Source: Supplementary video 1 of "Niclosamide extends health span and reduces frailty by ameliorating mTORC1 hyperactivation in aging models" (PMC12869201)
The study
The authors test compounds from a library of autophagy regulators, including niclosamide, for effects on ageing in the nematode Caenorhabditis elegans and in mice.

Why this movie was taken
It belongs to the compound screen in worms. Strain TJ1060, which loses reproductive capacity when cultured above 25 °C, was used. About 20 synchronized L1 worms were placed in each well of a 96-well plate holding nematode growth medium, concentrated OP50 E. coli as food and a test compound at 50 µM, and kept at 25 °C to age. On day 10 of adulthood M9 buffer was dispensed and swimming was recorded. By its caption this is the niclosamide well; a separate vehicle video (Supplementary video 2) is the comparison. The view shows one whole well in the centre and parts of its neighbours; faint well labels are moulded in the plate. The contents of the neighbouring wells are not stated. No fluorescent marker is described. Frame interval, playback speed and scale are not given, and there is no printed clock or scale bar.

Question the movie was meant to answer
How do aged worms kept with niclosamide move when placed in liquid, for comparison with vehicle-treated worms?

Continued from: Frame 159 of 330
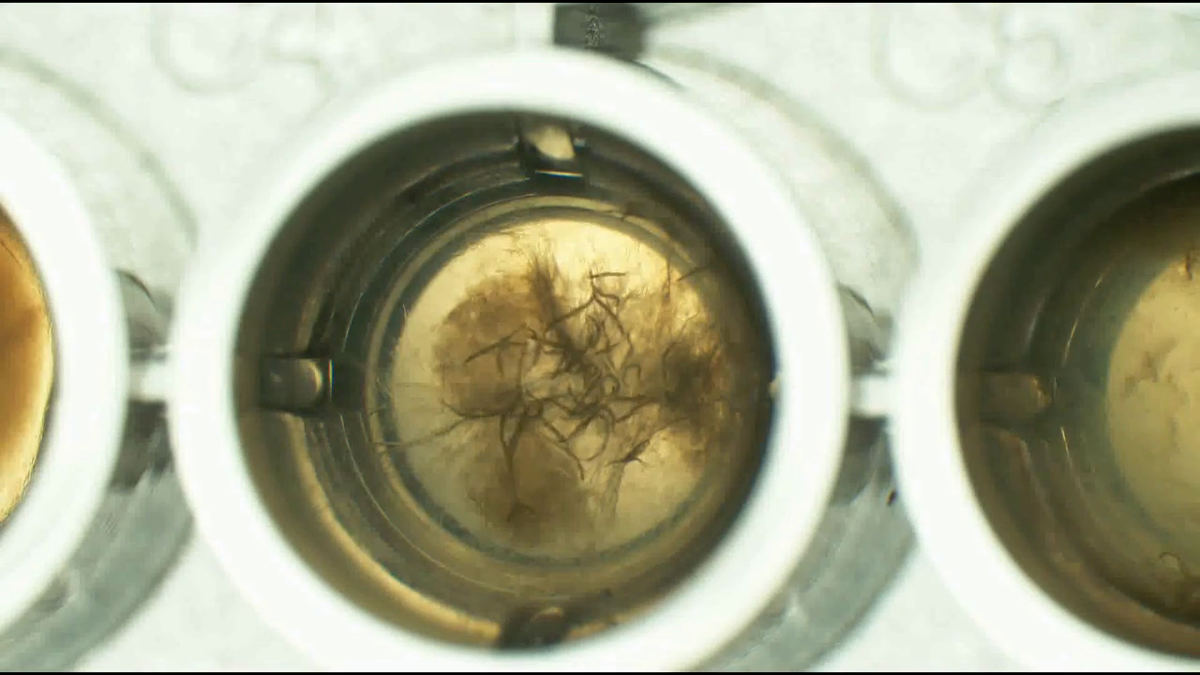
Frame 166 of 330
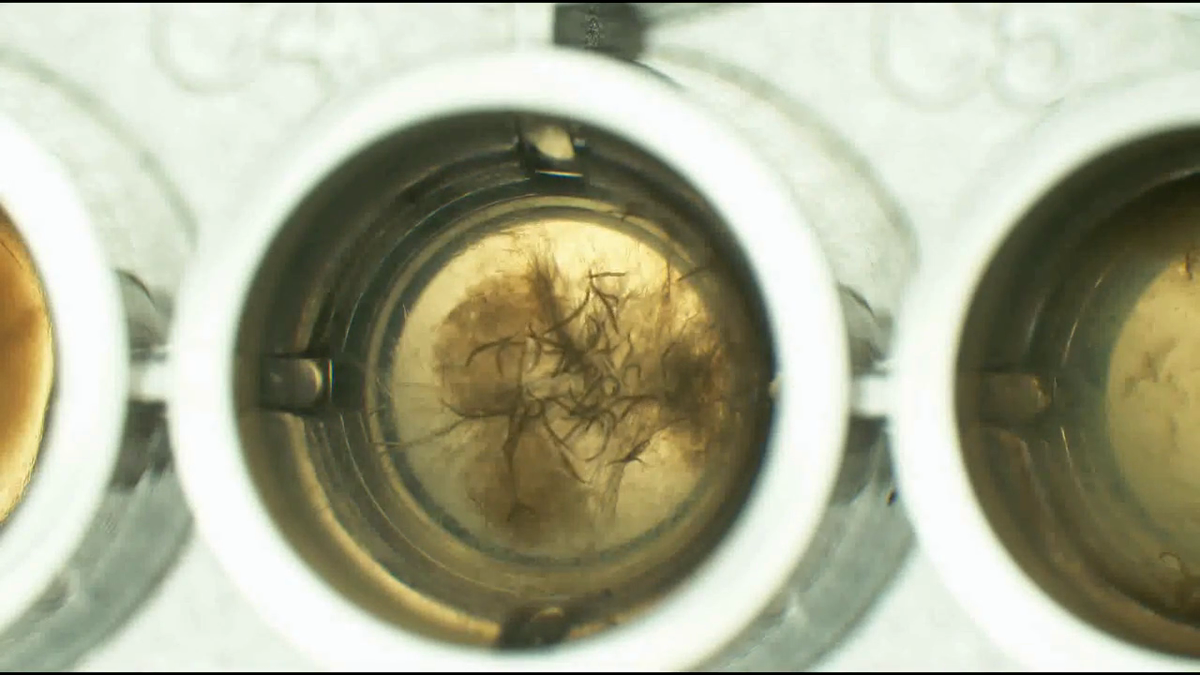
Several aged worms begin new bends within these seven frames, so the recent straight postures look like brief phases of the cycle rather than exhaustion. The left-margin worm, which had settled into a slant, curves into an arch again as its outer end turns down. Its earlier stillness was therefore probably a short pause or the straight passage between opposite bends. In the upper cluster, the tent of nearly straight bodies narrows: one limb sags into an arc while the other draws inward, as expected if muscle on one side of each body shortens again after the release, though pulling by entangled neighbours is possible.

Over the lower food patch, the slender worm instead releases its weak arch and straightens along a slant, and below the tangle's left side the gap between the two bodies closes. These fit relaxation after a bend, but the interval is too short to show a full reversal. The food patches and the small hook beside the tangle hardly change, so local muscle activity remains likelier than flow.

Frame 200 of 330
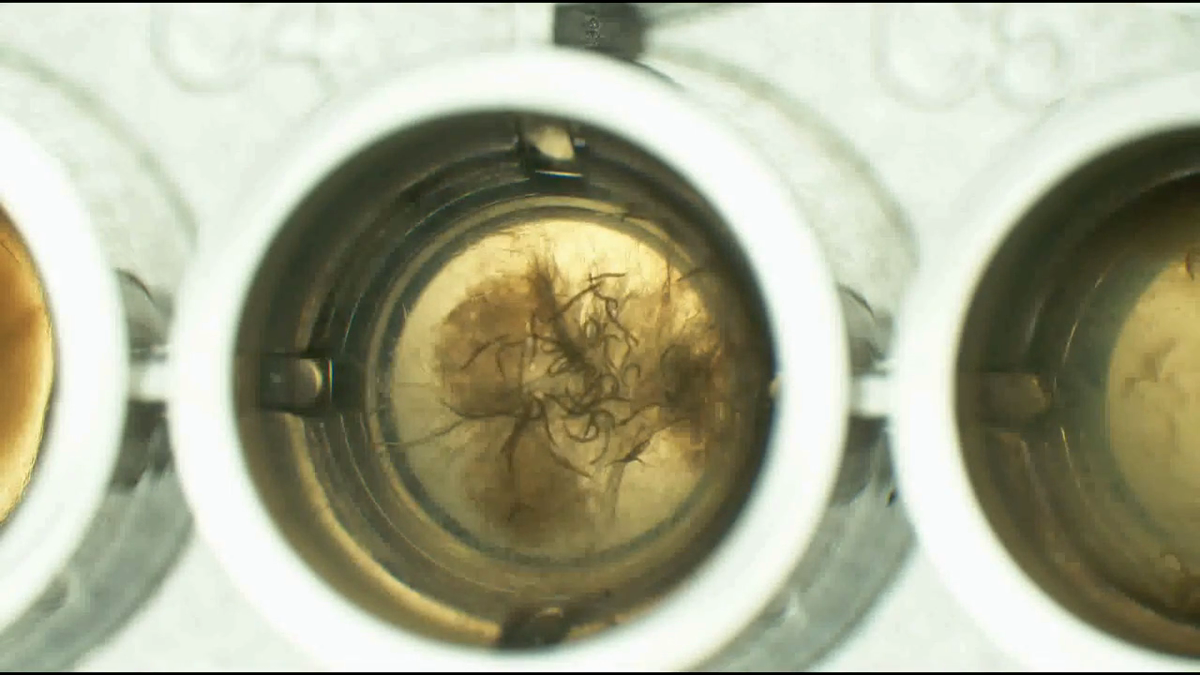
The aged worms are still alternating bending and release, and the slender worm over the lower food patch now reverses several times with much of its body clear of the tangle. It sags deeply, straightens, arches to the opposite side and then sags again. The two sags are about 24 frames apart and the arch falls halfway between, as expected if excitation passes regularly between opposing muscles. This supports the rhythm inferred earlier from crossing bodies.

In the upper cluster, the long slanting body loses its sag, rounds into a high arch, holds it briefly, then extends back to nearly straight about 23 frames after the start and stays fairly extended. That is a similar pace, though its neighbours may be pulling on it. Below the tangle's left side, the outer of the two bodies bows strongly away from its partner and then rejoins it; with its outer part free, its own muscle is the likelier cause. The left-margin worm flips its outer end upward, straightens, arches again and ends near a slant, so its earlier straightening was not lasting exhaustion. Quick bends between images could still be missed.

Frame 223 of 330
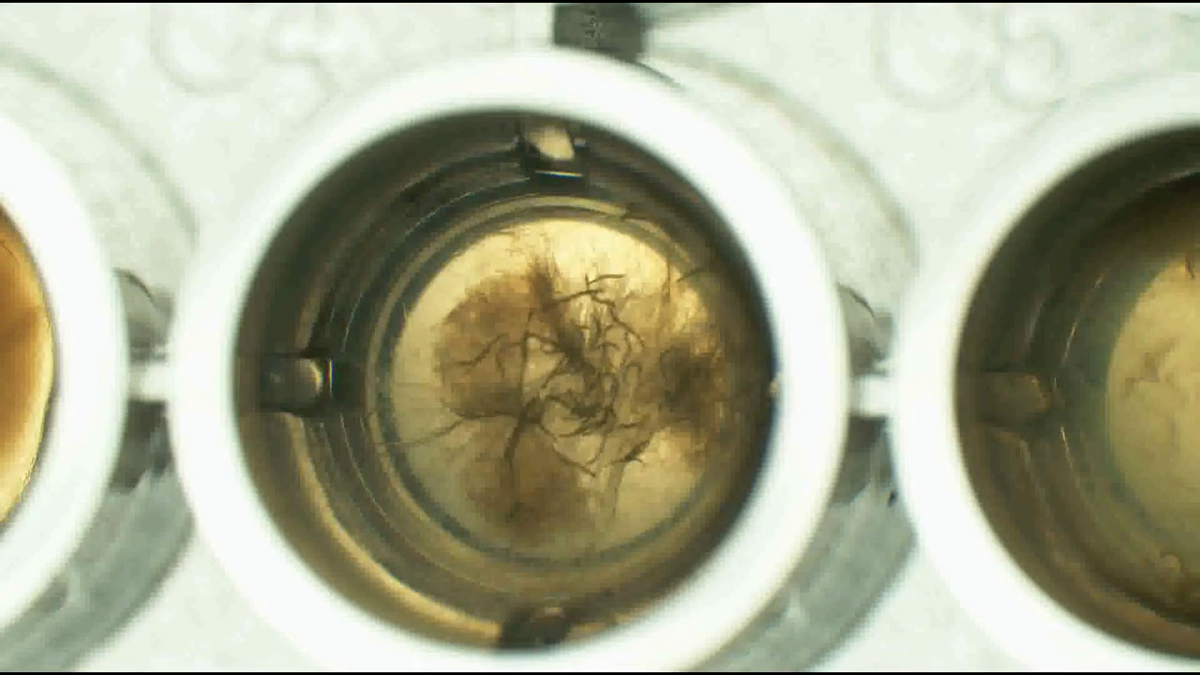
The aged worms keep alternating their bends, and the slender worm over the lower food patch continues its cycle. It starts on a slightly sagging slant, bows outward, straightens, then sags to the opposite side before starting to straighten again by the end. Contraction has apparently passed to the opposing muscles and back, with this sag a little over 20 frames after the last. That keeps to the rhythm seen in the previous interval, so a regular swim cycle is plausible for one animal, though its inner end is still hidden and frame rate is unknown.

The upper cluster's slanting body again rises into a high arch and then flattens and kinks, so the earlier bend and recovery was not isolated. The left-margin worm's arch gives way to a shallow wave, as when different segments bend in opposite directions. The rounded bodies between them collapse into a crossing bundle, where self-driven bending cannot be separated from neighbours pushing.

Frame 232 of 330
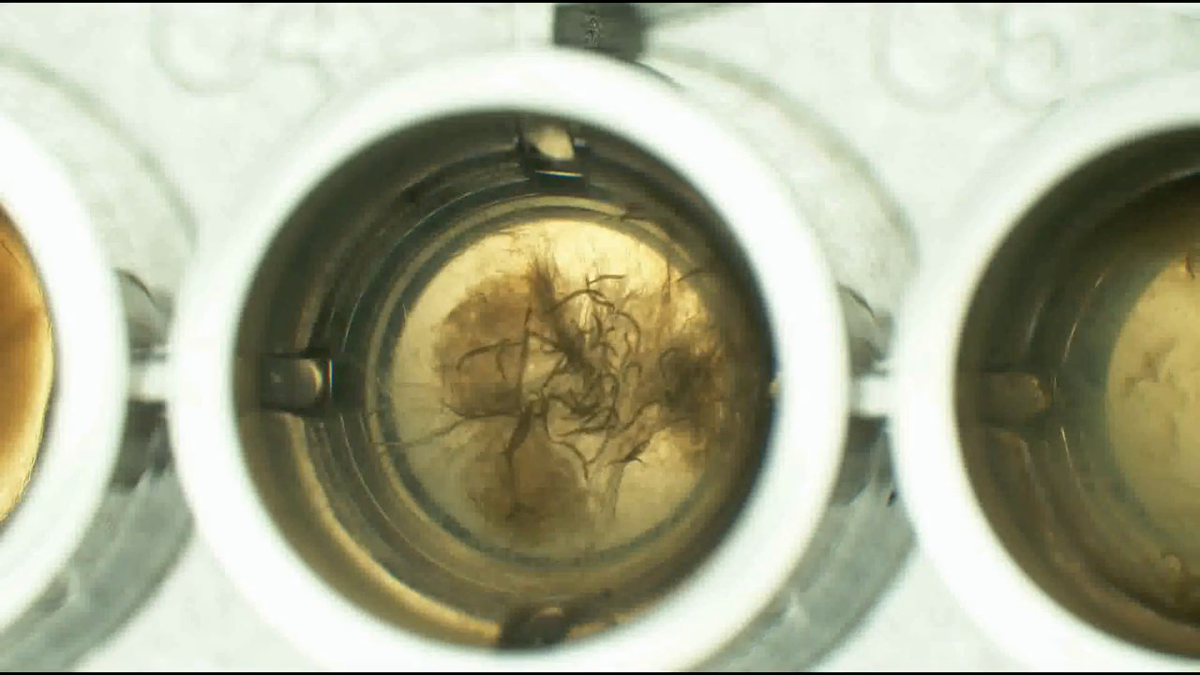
The aged worms have begun the return half of their bends, and the timing fits the rhythm proposed earlier. The slender worm over the lower food patch leaves its sag, passes through a straighter posture and bows outward by the end, about nine frames later. If this is the same animal, contraction has passed back to the opposing muscles in a little under half a cycle, as expected from continuing alternation. Its inner end still lies among other bodies, so the count remains approximate.

The left-margin worm's shallow wave resolves into a smooth arch with its outer end turned down, suggesting that segments bending in opposite directions now bend the same way. In the upper cluster, the kinked body rounds into an arch again, so its flattening was another release phase rather than lasting fatigue. A slender worm on the tangle's opposite flank, away from the left-margin worm, also bends into a deep hook and starts to open. The worm that began as a long hook beside the tangle now stands almost straight and scarcely changes, and the food patches stay put, so activity remains uneven and flow an unlikely cause.

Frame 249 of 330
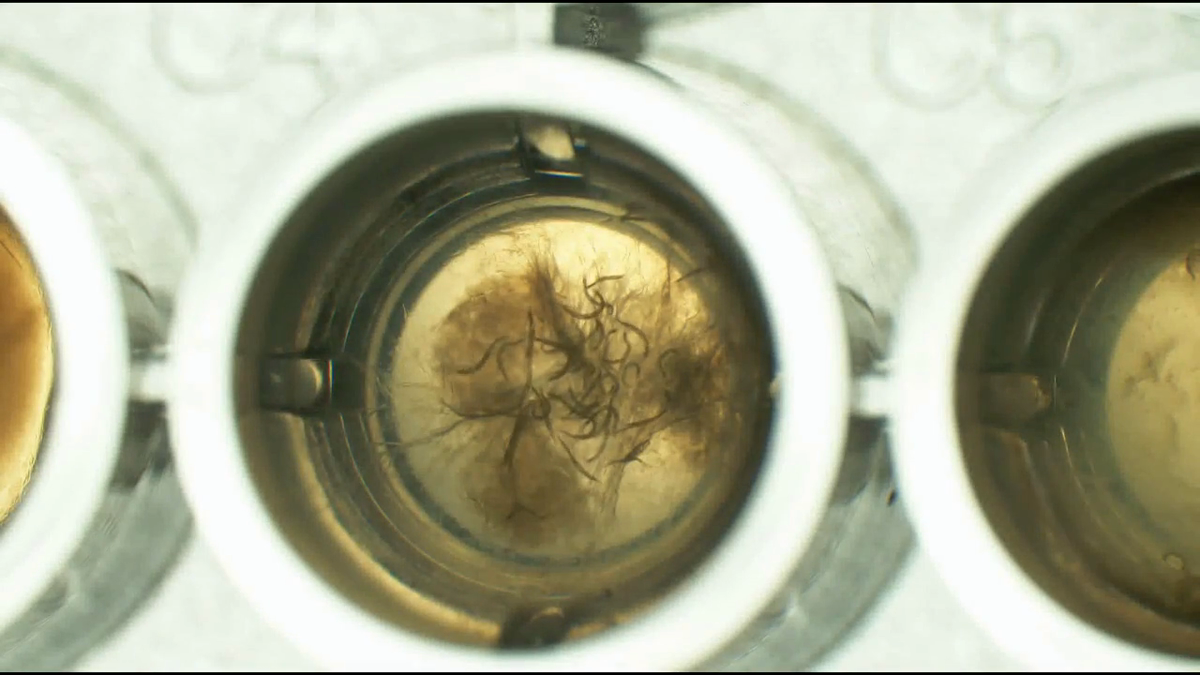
The aged worms keep reversing their bends, and the upper cluster now shows a full reversal. Its arched body flattens, passes through nearly straight and sags into a deep U within about 17 frames, as expected when excitation passes to the opposite muscles. Neighbours cross its inner end, so pulling may contribute.

The slender worm on the tangle's opposite flank gives a clearer cycle because most of its body is free. It loses its hook, curves the opposite way within about nine frames, passes through a straight slant and hooks again by the end, roughly 20 frames or a little more after its previous hook. The slender worm over the lower food patch also reverses, from outward bow to a sag in about nine frames, but then holds a nearly straight slant, so its cycle probably includes pauses. Two worms therefore keep a similar pace until one stops.

The left-margin worm's arch becomes a pronounced S, so neighbouring segments bend oppositely, consistent with a bend travelling along it. Below the tangle's left side, the paired bodies open a narrow gap and close it again. The upright worm that began as a hook stays nearly straight.

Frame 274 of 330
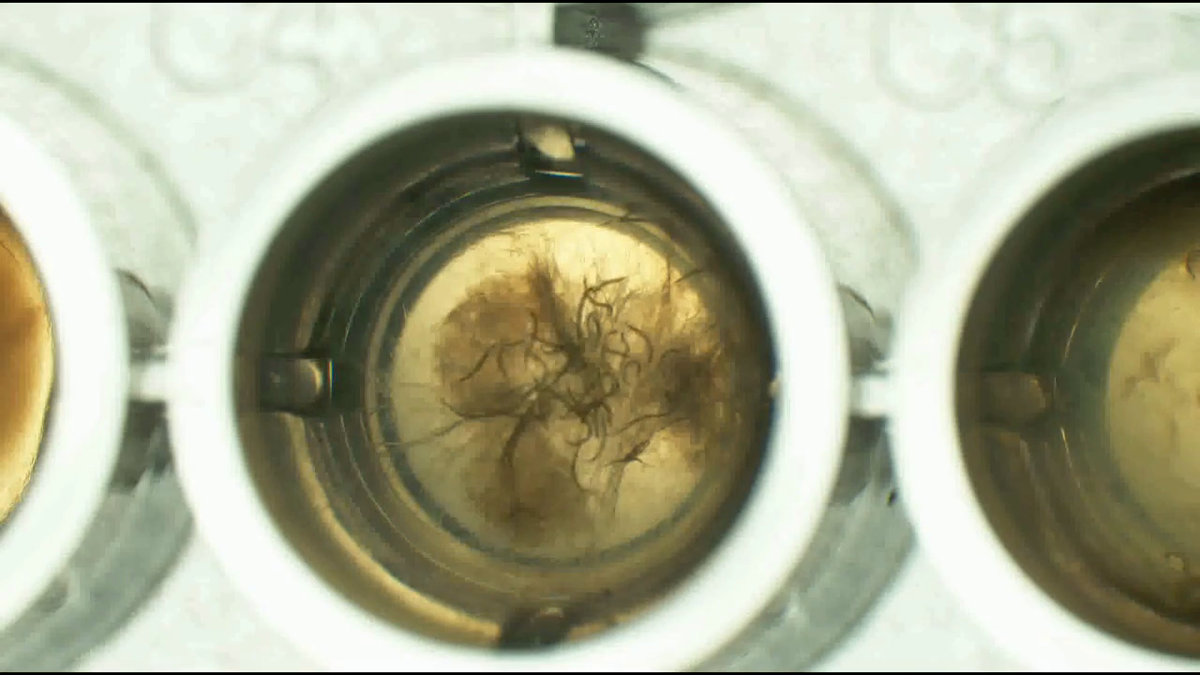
The aged worms keep alternating their bends, and the slender worm over the lower food patch resumes after its held slant. It bows outward for several frames, then curves the opposite way by the end, so excitation has probably passed to the opposing muscles in about 8 to 13 frames. That is close to the earlier half-cycle, which fits a rhythm interrupted by pauses, although its inner end remains hidden.

The flank worm again loses its hook, straightens, bends the opposite way and then hooks once more, about 25 frames after its last hook. This second free reversal shows a circuit that keeps returning to the same phase without the pause seen in its neighbour. Below the tangle's left side, the two bodies part around a widening gap and then close, now with the inner one bowing away from its partner, so they move relative to each other rather than as one limb.

In the upper cluster, the deep U gives way to upright, looped bodies, while the left-margin worm's S becomes an arch and then a slant. Activity is therefore sustained in several animals, but without vehicle it cannot be credited to niclosamide.

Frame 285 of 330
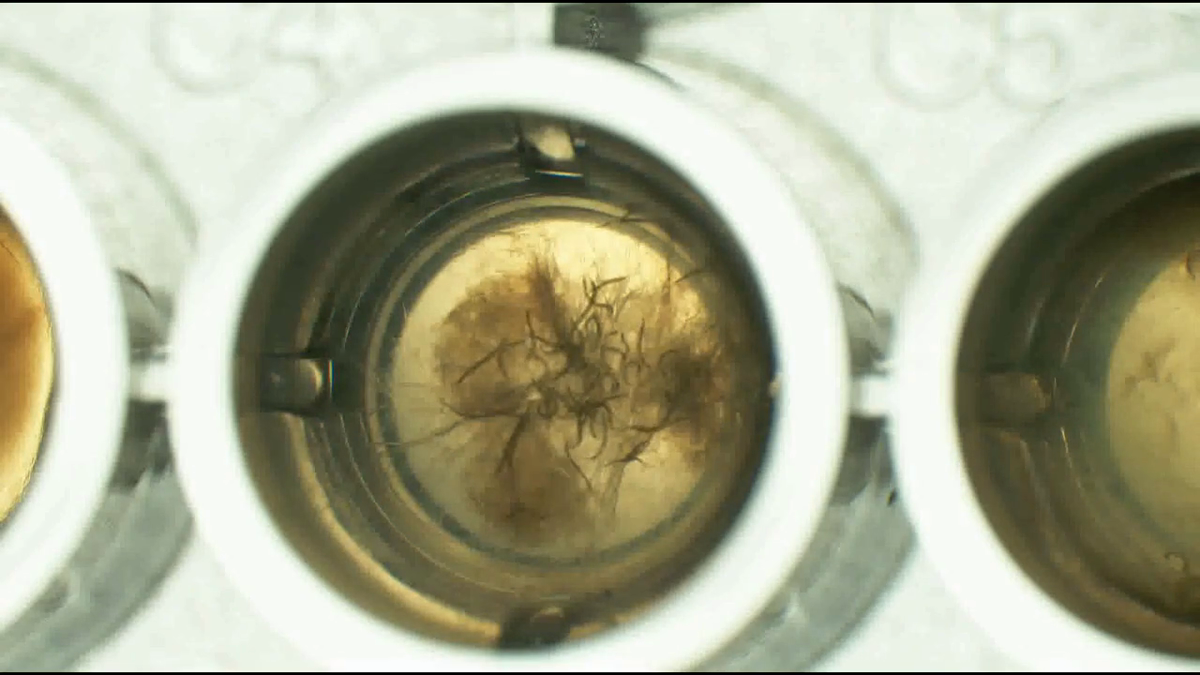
Several of these aged worms are in the release phase of a bend, when the muscles on the shortened side relax before the opposite side takes over. The slender worm over the lower food patch holds its deep curve for about four frames, then unrolls into a nearly straight slant by the end. The flank worm opens its hook over roughly the same frames into a more upright, extended posture, its third such release. Neither worm clearly reverses, so this is half a cycle at most.

Their near-simultaneous release may be chance between two animals with similar cycle lengths, or bodies touching in the tangle may be pushing each other; one shared release cannot separate these. The left-margin worm loses its slight curve and extends, while the upper loops open into splayed, forked bodies. The food patches remain in place, so a common push from flow is less likely.

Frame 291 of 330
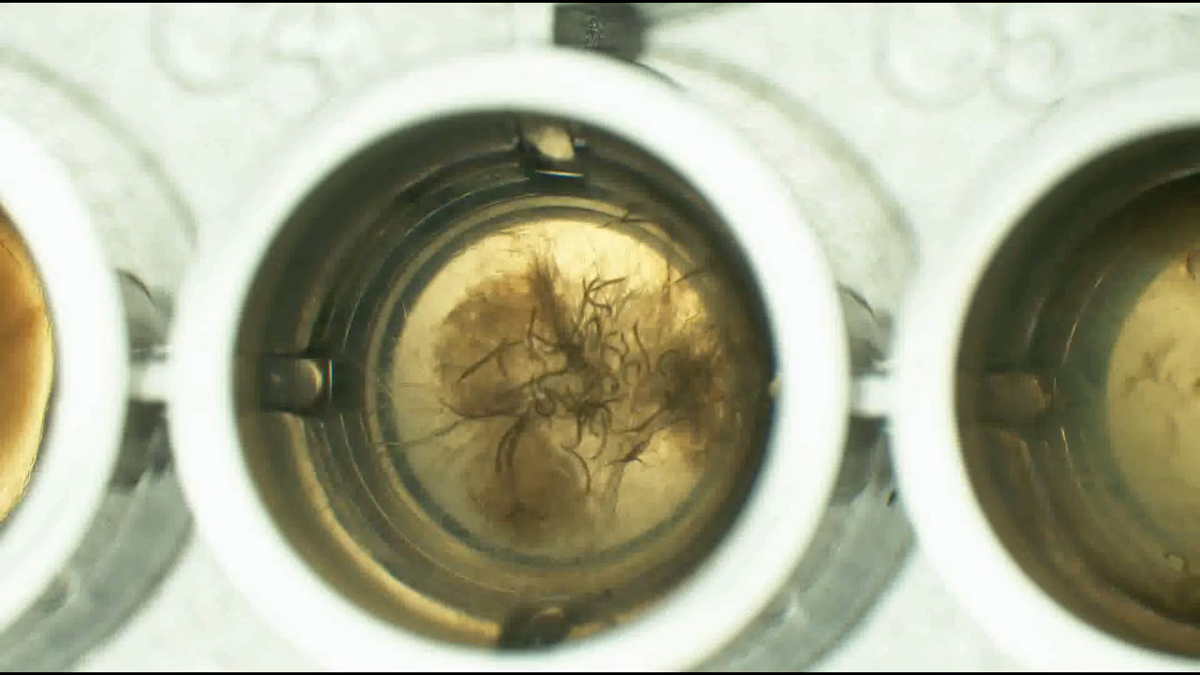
Several aged worms are starting new bends after the release just seen, so those extended postures were probably a passing phase of the swim cycle. The slender worm over the lower food patch leaves its straight slant and bows outward, the opposite way from its last deep curve, which completes the reversal begun in the previous interval. Below the tangle's left side, the apparent single thick limb bows and then separates into two curved bodies around a narrow gap. This repeats the parting noted earlier, as expected if muscle on one side of at least one worm shortens again, although one may be pushing the other.

The flank worm, recently upright, bends slightly the opposite way and then takes on a gently sinuous shape, as when neighbouring segments bend in opposite directions. In the upper cluster, the forked bodies round into closer arcs, and a small body at the tangle's left side tightens into a clearer loop. The left-margin worm stays on its slant, so it does not share the renewed bending. That difference, with the food patches still in place, favours individual muscle activity over a common flow.

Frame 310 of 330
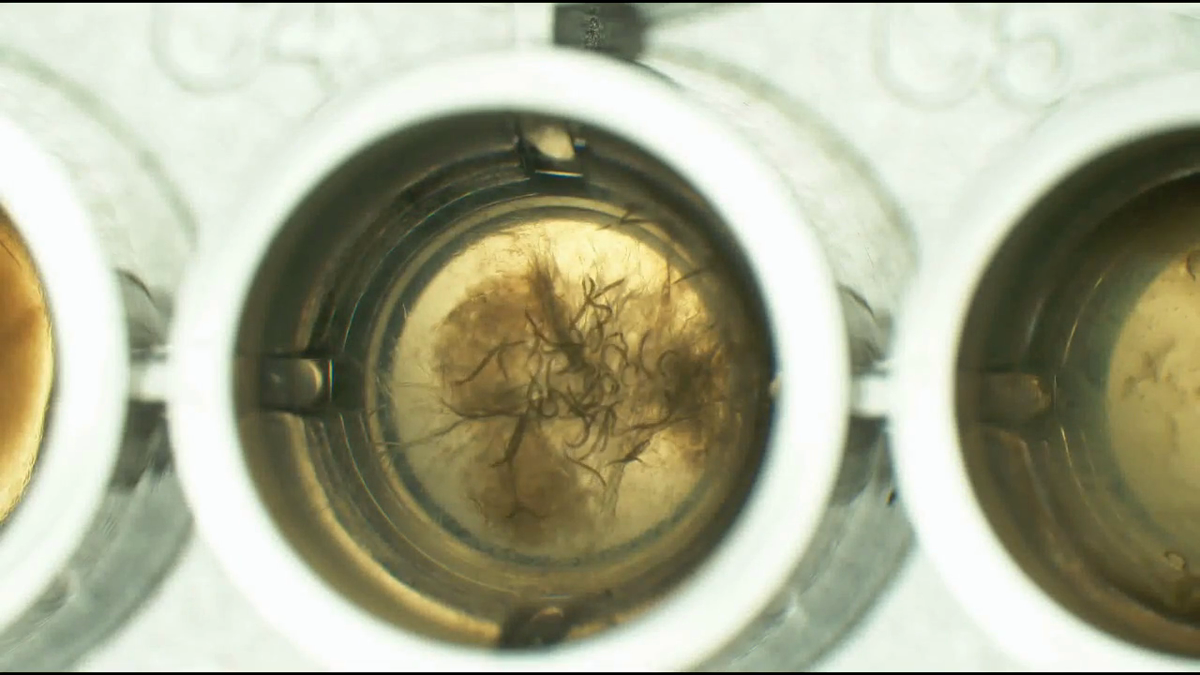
Opposing muscles are still taking turns in these aged worms, and the slender worm over the lower food patch reverses again. It unrolls from its outward bow into a straight slant, sags deeply, then loses that curve and begins to arch the opposite way within about nine frames. That is close to its earlier half-cycles, so its motor circuit probably keeps a similar pace between pauses, although other bodies hide its inner end. The flank worm also hooks, about 24 frames after its last hook, and then reverses, so the two still keep a similar pace.

Below the tangle's left side, the two bodies close their gap within about six frames and lie together as one thick, nearly straight limb, except that one free end turns outward. Repeated parting and rejoining suggests repeated bending and relaxation, perhaps with each worm restraining the other. The left-margin worm ends its pause with only a shallow arch before returning to a slant, a weaker bend than its neighbours make. In the upper cluster, the rounded arcs open into upright, crossing bodies. Activity remains sustained but uneven, and its vigour relative to vehicle is still unknown.

